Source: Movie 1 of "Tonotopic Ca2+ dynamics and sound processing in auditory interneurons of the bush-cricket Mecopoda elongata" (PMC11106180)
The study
The authors fill single identified neurons, TN-1 or ON-1, in the exposed prothoracic ganglion with a calcium indicator through a microelectrode, play sounds from a loudspeaker in front of the animal, and combine calcium imaging with intracellular recording of spikes.

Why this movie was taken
By file order and text it shows TN-1 in a live preparation during playback of a species-specific chirp (280 ms, gradual onset, 70 dB SPL); the frames do not name the neuron. The indicator is Oregon Green BAPTA-1 (brighter when calcium rises), imaged by wide-field camera. Panels, left to right: raw fluorescence (grey), merge of raw and change, and DF/F (relative change from baseline) in false colour, with a colour bar at right. The clock runs from -0.40 to 2.22 s, about 20 ms per distinct frame; what time zero marks is not stated. It is probably an average of several presentations. The white scale bar is unlabelled (100 µm in the matching figure).

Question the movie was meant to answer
Does calcium in the neuron's dendritic region change around a chirp, and if so where and with what time course?

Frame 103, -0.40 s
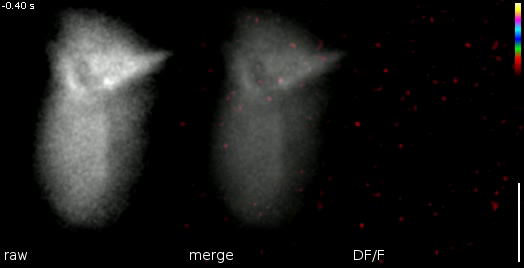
The cell here is TN-1, named in the movie's opening title with the chirp stimulus, a T-shaped auditory interneuron in the bush-cricket's prothoracic ganglion. Auditory receptor neurons in the foreleg ears send their axons into this ganglion, where their endings overlap TN-1's dendrites (PMC13198461), and excite them, probably through cholinergic synapses. TN-1 typically fires phasically and may habituate readily, and related katydid neurons are linked to detecting bat calls. In this species, however, spikes attributed to TN-1 follow the successive pulses of a chirp (PMC13198461). Calcium could enter its dendrites through synaptic receptors and voltage-gated channels, and calcium-activated currents could then reduce later firing. The experiment asks whether a chirp whose loudness builds gradually raises dendritic calcium, where, and for how long.

The neuron is now at its reference level. Oregon Green BAPTA-1 fluoresces appreciably even at resting calcium, so the raw panel shows where the filled cell lies rather than activity. The brighter wedge probably contains thicker or denser neurites converging on a main process at its tip, and the dimmer oval probably finer or deeper dendrites; at over 100 µm across, if the bar is 100 µm, the oval is too large for a typical insect cell body. Wide-field blur hides individual branches. DF/F contains only isolated specks, many beyond the neuron, as expected from camera noise over a dim background. No branch shows an organised calcium rise, though this cannot exclude spikes too few to detect.

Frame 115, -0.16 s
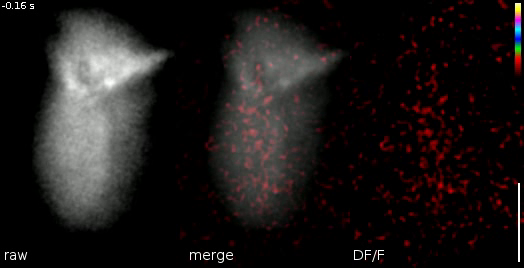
TN-1's dendrites begin to take up calcium at the very end of this interval. DF/F stays at scattered specks through -0.20 s, then by -0.16 s weak signal clusters over the dimmer oval, with little over the bright wedge. Raw fluorescence agrees: along the middle of the oval it is up about 2% at -0.18 s and 4% at -0.16 s, against about 1% in the wedge and a baseline that wavers by about 0.2%. The rise is small but real and local. It fits receptor axons depolarising many fine dendrites, with calcium entering through synaptic receptors, voltage-gated channels or both. Fine branches have more membrane per volume, so the same influx changes their calcium more than in thick neurites.

Specks also increase beyond the cell, probably because some of the arbor's light scatters into a dim background. What time zero marks is not stated, so the latency from the sound is unknown. In this study's ON-1 chirp recording, calcium already rises by -0.28 s; if the two clocks match, the chirp was probably under way before TN-1 began to load.

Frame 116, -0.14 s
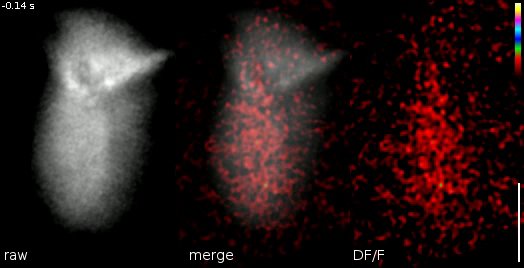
TN-1's dendrites are now clearly taking up calcium. Within one 20 ms step, DF/F fills in along the middle of the oval and thins toward its edges, while the bright wedge changes little apart from a weak strip where it joins the oval. Raw fluorescence is up about 10% in the middle of the oval but only 3% in the wedge. Bleaching or a lamp flicker should change the whole filled cell, so this pattern favours local influx. So steep a rise suggests that many inputs arrived together, probably synchronous receptor firing that depolarised the dendrites and perhaps triggered spikes, though no voltage is shown.

The DF/F change is still near the bottom of the scale. Many of the same specks recur and strengthen, so the grain probably reflects shared baseline noise or smoothing rather than individual branches. The weaker increase beyond the cell could be scattered light over a dim background.

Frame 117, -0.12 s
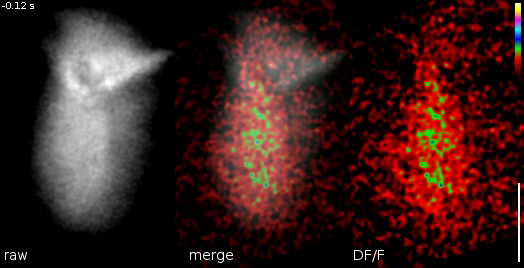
TN-1's dendrites are still gaining calcium faster than buffers and pumps can remove it. In another 20 ms, DF/F fills most of the oval, and a patchy band along its middle climbs to the next level of the scale. Calcium diffuses only a few micrometres in that time, so a rise along the whole band implies entry at many sites at once, through synapses, voltage-gated channels opened by shared depolarisation, or both. Continued receptor input or successive spikes could sustain the climb.

The strong middle may mark where receptor endings contact the dendrites most densely, but overlapping branches and blur would also favour the centre, and unchanging background light would dilute DF/F toward the edges. The wedge now shows weak, diffuse signal, least along its tapering process. Its larger volume per membrane area could mute a real rise there, while some of the weak signal is probably scattered from the oval, since similar specks lie beyond the cell.

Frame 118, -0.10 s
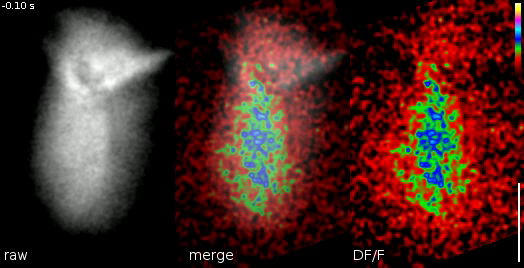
Calcium entry into TN-1's dendrites shows no sign of slackening: the middle of the oval climbs to a higher DF/F level, about as large a step as the last, while the earlier middle level now covers much of the surrounding arbor. Oregon Green BAPTA-1 binds calcium within milliseconds, so a climb lasting about 60 ms probably reflects continued influx, from a spike train or sustained synaptic depolarisation, rather than one brief entry with a slow dye. If trials were averaged, responses starting at different times could also stretch it.

The strongest patches grow around sites already leading at -0.12 s, and the flanks rise with them. This fits the whole dendritic field gaining calcium together, with its centre ahead, better than calcium spreading outward from the middle. The wedge rises only weakly, and least along its tapering process, so the large change remains dendritic. Signal beyond the cell also strengthens, so scattered light probably contributes to the weak outer rise.

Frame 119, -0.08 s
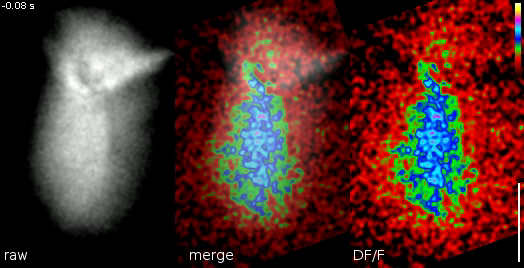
TN-1's dendrites are still loading calcium, now for about 80 ms, and entry still outpaces removal, but the climb begins to slow: raw fluorescence in the active core gains about 6% of baseline in this step, after about 8% in each of the last two. Its highest points pass the middle of the DF/F scale. Sites that led before remain ahead while the gaps between them fill, which again favours entry throughout the arbor, sustained by continuing synaptic drive or spikes. The slowing could mean weaker influx, faster removal as calcium builds up, or an indicator beginning to fill.

The response also has a clearer anatomical edge. Where the oval's brighter part meets its dim flank, DF/F drops by nearly half within about 30 µm, if the bar is 100 µm. The flank still rises above the field beyond the cell, so it probably holds fewer responsive dendrites, or dendrites diluted by out-of-focus light, rather than none. At the other end, a narrow strip entering the wedge's base reaches nearly the core's level. It is probably a neurite joining the dendrites to the main process, so the earlier idea that thick neurites mute the rise cannot apply to the whole wedge. The tapering process rises no more than the field beyond the cell; depolarisation may still reach it without opening many calcium channels there.

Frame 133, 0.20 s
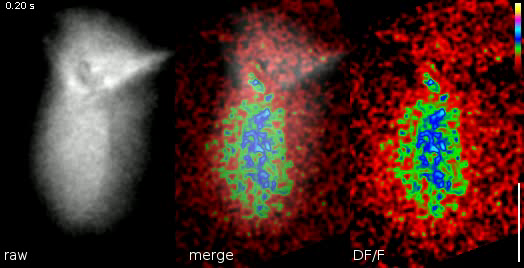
TN-1's dendrites stop gaining calcium and begin clearing it. DF/F climbs until about -0.04 s, when parts of the core reach the upper scale and its raw fluorescence stands about 38% above baseline, holds near that level to 0.02 s, then falls steadily. At the plateau, entry roughly balances removal; afterwards synaptic drive or spiking has probably waned, letting pumps, exchangers and internal stores dominate. The rise took about 140 ms, but at 0.20 s the core still holds about 70% of its peak signal, as expected when clearance is slower than influx. Oregon Green BAPTA-1 binds calcium tightly and probably prolongs this tail.

Core and flanks decline together, with the core still highest, so calcium is probably removed locally rather than draining outward. The strip in the wedge's base peaks and fades with the arbor but outlasts its surroundings, supporting a responsive neurite there. Weak signal beyond the cell also recedes, consistent with scattered light. Without a sound marker, the fall could reflect the chirp ending or TN-1 adapting during it. The study's ON-1 chirp recording favours the first: there calcium climbs for about 280 ms, the length of a chirp, and also peaks just before time zero.

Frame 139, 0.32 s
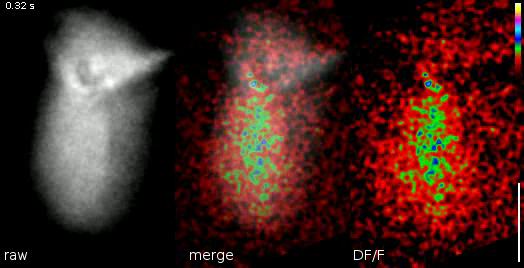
TN-1's dendrites keep clearing calcium, with no second rise to suggest renewed strong drive. The core falls step by step from the middle of the scale until only isolated points remain there, and its raw fluorescence still holds a little over half of its peak rise. The fall slows smoothly from the plateau onward rather than at one moment, as expected if pumps and exchangers remove less calcium as its level drops. Weak continuing input that merely slows the decline cannot be excluded.

The responding area appears to narrow because flanks that peaked lower drop below the lower levels first. The same central sites stay highest, so calcium is not visibly retreating or spreading. The neurite in the wedge's base still shows a few points as strong as the core's, but as a fraction of its own peak it has fallen as far as the core, so thick and fine processes clear at similar speeds here. Calcium still above baseline could prolong any calcium-activated current that reduces firing; no voltage here tests that.

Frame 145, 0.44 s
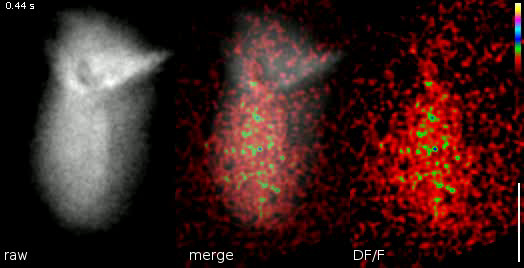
TN-1's dendrites keep clearing calcium without interruption, and most of the arbor has now dropped to the lowest part of the DF/F scale. The continuous middle band breaks into scattered points, with only one or two still at the higher level. No step reverses the decline, so strong synaptic drive or spiking has probably not resumed. Roughly 0.4 s after the plateau, raw fluorescence in the core still holds nearly half of its peak rise, and the oval stands out from the noise beyond the cell, including along its edge with the dim flank, so calcium remains well elevated across the arbor.

The neurite in the wedge's base loses its highest level by about 0.38 s, while a few core points keep theirs. Both keep a similar fraction of their own peaks, as does the flank, which favours local removal everywhere at about the same rate.

Chirps of this species recur about every two seconds (PMC13198461), so at this pace most of the calcium would probably be removed before another arrived, limiting carry-over of any calcium-dependent inhibition.

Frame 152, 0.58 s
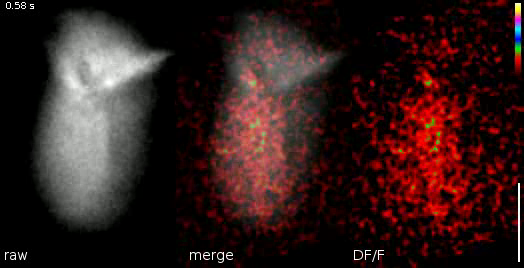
TN-1's dendrites are in the slow tail of calcium clearance, still well above their reference level about 0.55 s after the plateau, with somewhat over a third of the core's peak rise left in raw fluorescence. The scattered higher points drop out one after another until only a few remain, in the part of the core nearer the wedge and at the neurite in the wedge's base. The far end of the arbor has lost nearly all of its own. Since core, far end and neurite keep similar fractions of their own peaks, this shows which sites stood highest on the DF/F scale rather than slower removal near the wedge.

Signal beyond the cell weakens too, as expected if some was scattered light, though slight bleaching could add to so small a fall. In field-cricket omega neurons, calcium built up by sustained song lingers for seconds and is linked to reduced responsiveness. Here, a single brief load has lost about 60% in a little over half a second, so any such after-effect would probably be shorter.

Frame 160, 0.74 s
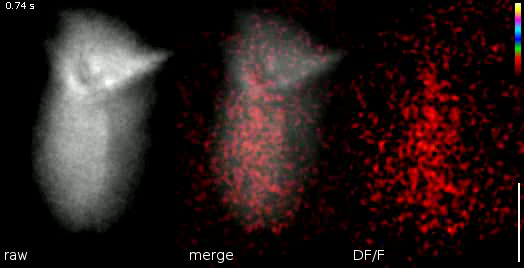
TN-1's dendrites have removed about two thirds of their calcium load, and what remains is still measurable: raw fluorescence in the core stands about 11% above baseline, roughly 30% of its peak rise. The last higher DF/F points fade in the core by 0.74 s, and dark gaps open through the arbor. That display cuts off small changes, so the gaps mean the rise is nearing its lower limit, not that these dendrites are back at rest. The residue is still organised: signal stays denser along the core and into the wedge's base than beyond the cell. Core, far end and neurite each keep about a third of their own peaks, so the whole arbor clears at a similar pace, with no visible spread toward the tapering process.

The small steps suggest slow extrusion, perhaps prolonged by calcium coming off buffers, including the indicator, or leaking from internal stores. Oregon Green BAPTA-1's high affinity lets it report modest residual calcium. Potassium channels needing high local calcium would probably have closed already, while more sensitive ones might still be weakly active; the movie cannot test either.

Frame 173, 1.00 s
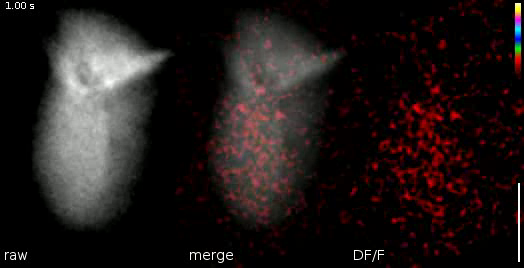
TN-1's dendrites still hold about a fifth of their calcium signal about 1 s after the plateau, with raw fluorescence in the core about 8% above baseline. On DF/F the continuous core thins and breaks into separate points, and by 1.00 s only a sparse cluster remains over the oval, still denser than the specks beyond the cell. With less calcium left, high-affinity, low-capacity pumps in the plasma membrane and internal stores probably do more of the work, since sodium-calcium exchange contributes most at higher loads. That would fit this slow finish, although the movie cannot separate the transporters.

The neurite in the wedge's base flickers around the display's lower limit, yet its raw signal also keeps about a fifth of its peak, so it is clearing in step with the dendrites. Nothing reignites, so a further strong input to TN-1 is unlikely so far.

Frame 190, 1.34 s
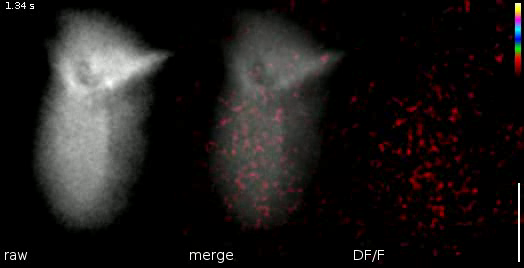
TN-1's dendrites edge closer to resting calcium about 1.3 s after the plateau, with roughly 15% of the core's peak rise left in raw fluorescence. The DF/F points thin gradually through 1.34 s, but they remain denser over the oval than beyond the cell, so the residue is real. Since the plateau the fractional rate of loss has fallen to about half, which fits pumps working against a small remaining load, the resting leak into the cell, and calcium coming off the indicator. Slight bleaching would also lower DF/F, so full recovery could be somewhat later than it appears.

The part of the core nearer the wedge loses its lead, leaving sparse points across the arbor, including its far end. Any remaining regional difference on DF/F is smaller than the noise. A lone point on the tapering process at 1.34 s is no more than flicker. With no organised rise anywhere, the dendrites show no sign of renewed strong input, though a few isolated spikes could go undetected.

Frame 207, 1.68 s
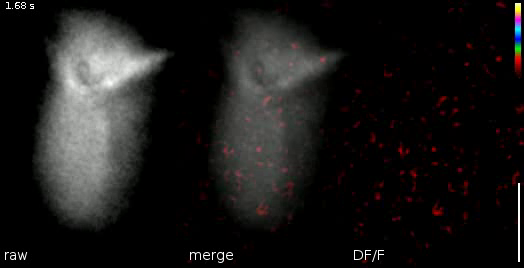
TN-1's dendrites are near resting calcium but not yet back to it, about 1.6 s after the plateau ended. The DF/F points keep thinning, yet they stay denser over the arbor than beyond the cell, and raw fluorescence in the core is still about 3% above baseline at 1.68 s, roughly 8% of its peak rise. The wedge, by contrast, has returned to its starting brightness, so the excess is local to the dendrites and is not lamp drift. Slow extrusion against the resting leak, with calcium unbinding from buffers, probably sets this long tail. The load is so far almost fully reversed; bleaching could make recovery look a little more complete than it is.

One small hook-shaped spot near the far end of the arbor stays from about 1.5 to 1.68 s, longer than most grain. It could be a branch holding residual calcium, but it remains at the lowest level and temporal smoothing could make noise linger, so it is not evidence of new input. With chirps about two seconds apart, each would probably find these dendrites almost reset.

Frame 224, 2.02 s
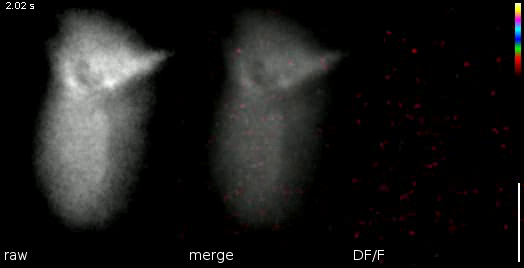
TN-1's dendrites continue their last slow clearance through 2.02 s. DF/F points over the arbor thin toward the density beyond the cell, but raw fluorescence in the core still stands about 2.5% above baseline, some 6% of its peak rise, while the wedge is at its starting level. A small residue of calcium, partly held on the indicator, probably persists below what DF/F displays. The hook-shaped spot weakens by 1.74 s and is lost among shifting grain by 1.84 s. Neither its loss nor its earlier persistence is good evidence of calcium handling in a single branch.

The absence of a new rise is informative because the first began near -0.16 s, so a chirp repeated every two seconds should have evoked another at about 1.84 s. None appears, even though the first needed well under 0.2 s to reach its plateau. Probably no second chirp was played by then; the study's ON-1 chirp recording likewise shows one transient in about nine seconds, so presentations were probably spaced far apart. TN-1 habituates readily, so a chirp that no longer drove it strongly remains possible without a sound trace. The dendrites also show no delayed or rebound calcium entry.

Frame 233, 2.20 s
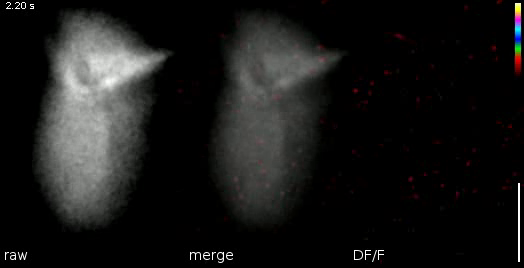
TN-1's dendrites come within about 1% of their resting fluorescence by 2.20 s, with no event in this interval. DF/F points shift and thin further over arbor and surroundings alike, and the core's last few percent of its calcium signal continues to drain away.

The quiet now extends about 0.36 s beyond the time when a chirp repeated every two seconds would have evoked another rise. That leaves room for a response delayed by more than a whole 280 ms chirp, and none appears. A second presentation therefore looks less likely still, though strong habituation cannot be excluded.

Overall, the movie shows one calcium transient across the arbor: about 140 ms of loading, a brief plateau, then about two seconds of clearance that is half complete by 0.42 s. Because loading is shorter than the chirp, TN-1 was probably driven strongly during only part of it, perhaps once the gradually building sound crossed threshold. ON-1, in its own chirp recording, starts about 100 ms earlier and also peaks just before time zero, so the sound's end probably stopped TN-1's loading, although adaptation could contribute. A sound or spike trace is needed to distinguish these endings.

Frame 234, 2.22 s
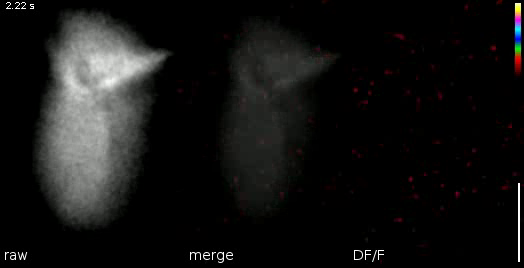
TN-1's dendrites show no change in this last 20 ms step, with raw fluorescence in the core about 1% above its starting level, so resting leak and extrusion are nearly in balance. DF/F holds only sparse points, hardly denser over the arbor than beyond the cell, and the few that shift form no organised rise. The merged view of the neuron darkens abruptly, but raw fluorescence keeps its brightness and outline, so this is a display or encoding effect at the movie's end. A real calcium fall, dye loss, bleaching or focus shift should have altered the raw signal too.

The steady raw image also shows that the cell stayed filled and in place, so the earlier decline is better explained by calcium clearance than by dye leakage or movement, although slight bleaching remains possible.

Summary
The neuron, TN-1 by the movie's title, receives input from auditory receptor axons on its prothoracic dendrites, and synaptic depolarisation and spiking can let calcium in. Oregon Green BAPTA-1 reports one such event. The dendrites are at reference level at -0.40 s. Calcium starts to rise at about -0.18 s and clearly by -0.14 s, strongest along the middle of the arbor. By -0.10 s this core and a neurite entering the wedge's base are rising together, while the tapering process rises no more than the field beyond the cell. Loading takes about 140 ms and levels off from about -0.04 to 0.02 s, with raw fluorescence in the core about 38% above baseline, when entry roughly balances removal. Clearance then dominates, probably through pumps and exchangers as drive wanes. Half the rise is gone by 0.42 s; about a fifth remains at 1.00 s, 15% at 1.34 s and 6% at 2.02 s. The dendrites are within about 1% of resting fluorescence by 2.22 s, with no second rise. Membrane voltage, spikes and sound are not shown.

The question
The movie answers partly. Where and when calcium changes is clear: frames from -0.16 to 0.02 s show it rising through the dendritic arbor, most along its middle, with little change in the tapering process. Frames from 0.20 to about 2.2 s show slower clearance at a similar pace in core, flanks and neurite, and -0.40 s gives a quiet reference. Wide-field blur hides individual branches, and scattered light probably adds to the weak outer signal. The link to the chirp is not shown: time zero is undefined, the rise begins before it, and there is no sound trace or silent control. The study's ON-1 chirp recording helps: there calcium rises from about -0.28 s and peaks just before zero. If both clocks share a reference, the 280 ms chirp probably ended near zero, and TN-1's rise is a response to its later part. The exact latency cannot be measured.

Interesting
1. TN-1 loads for about 140 ms, less than the 280 ms chirp, and starts about 100 ms after ON-1 does in its own chirp recording. TN-1 may be driven strongly only once the gradual onset crosses threshold; in this species, spikes attributed to TN-1 reach their highest rates by the chirp's fifth pulse (PMC13198461). Confidence is low to moderate, because sound timing is missing, the recordings may not share a clock, and averaging could alter the time course. Varying chirp duration and onset ramp while recording spikes would test this.

2. The response falls by nearly half within about 30 µm at the dim flank, which still loads, and hardly enters the tapering process. Receptor input or calcium channels may be densest in part of the cell. Confidence is moderate for the gradient, low for the cause, since out-of-focus light could dilute DF/F. Two-photon imaging with labelled receptor endings, and current-evoked spikes without sound, would separate these explanations.

3. Residual calcium outlasts the plateau by about two seconds, but only some 6% of the peak signal is left after one chirp period. Calcium-dependent inhibition might affect closely spaced sounds more than successive chirps. Confidence is low, since the indicator slows clearance and bleaching could mimic recovery. Paired chirps at different intervals, with a lower-affinity indicator and with calcium chelated by BAPTA, would test it.

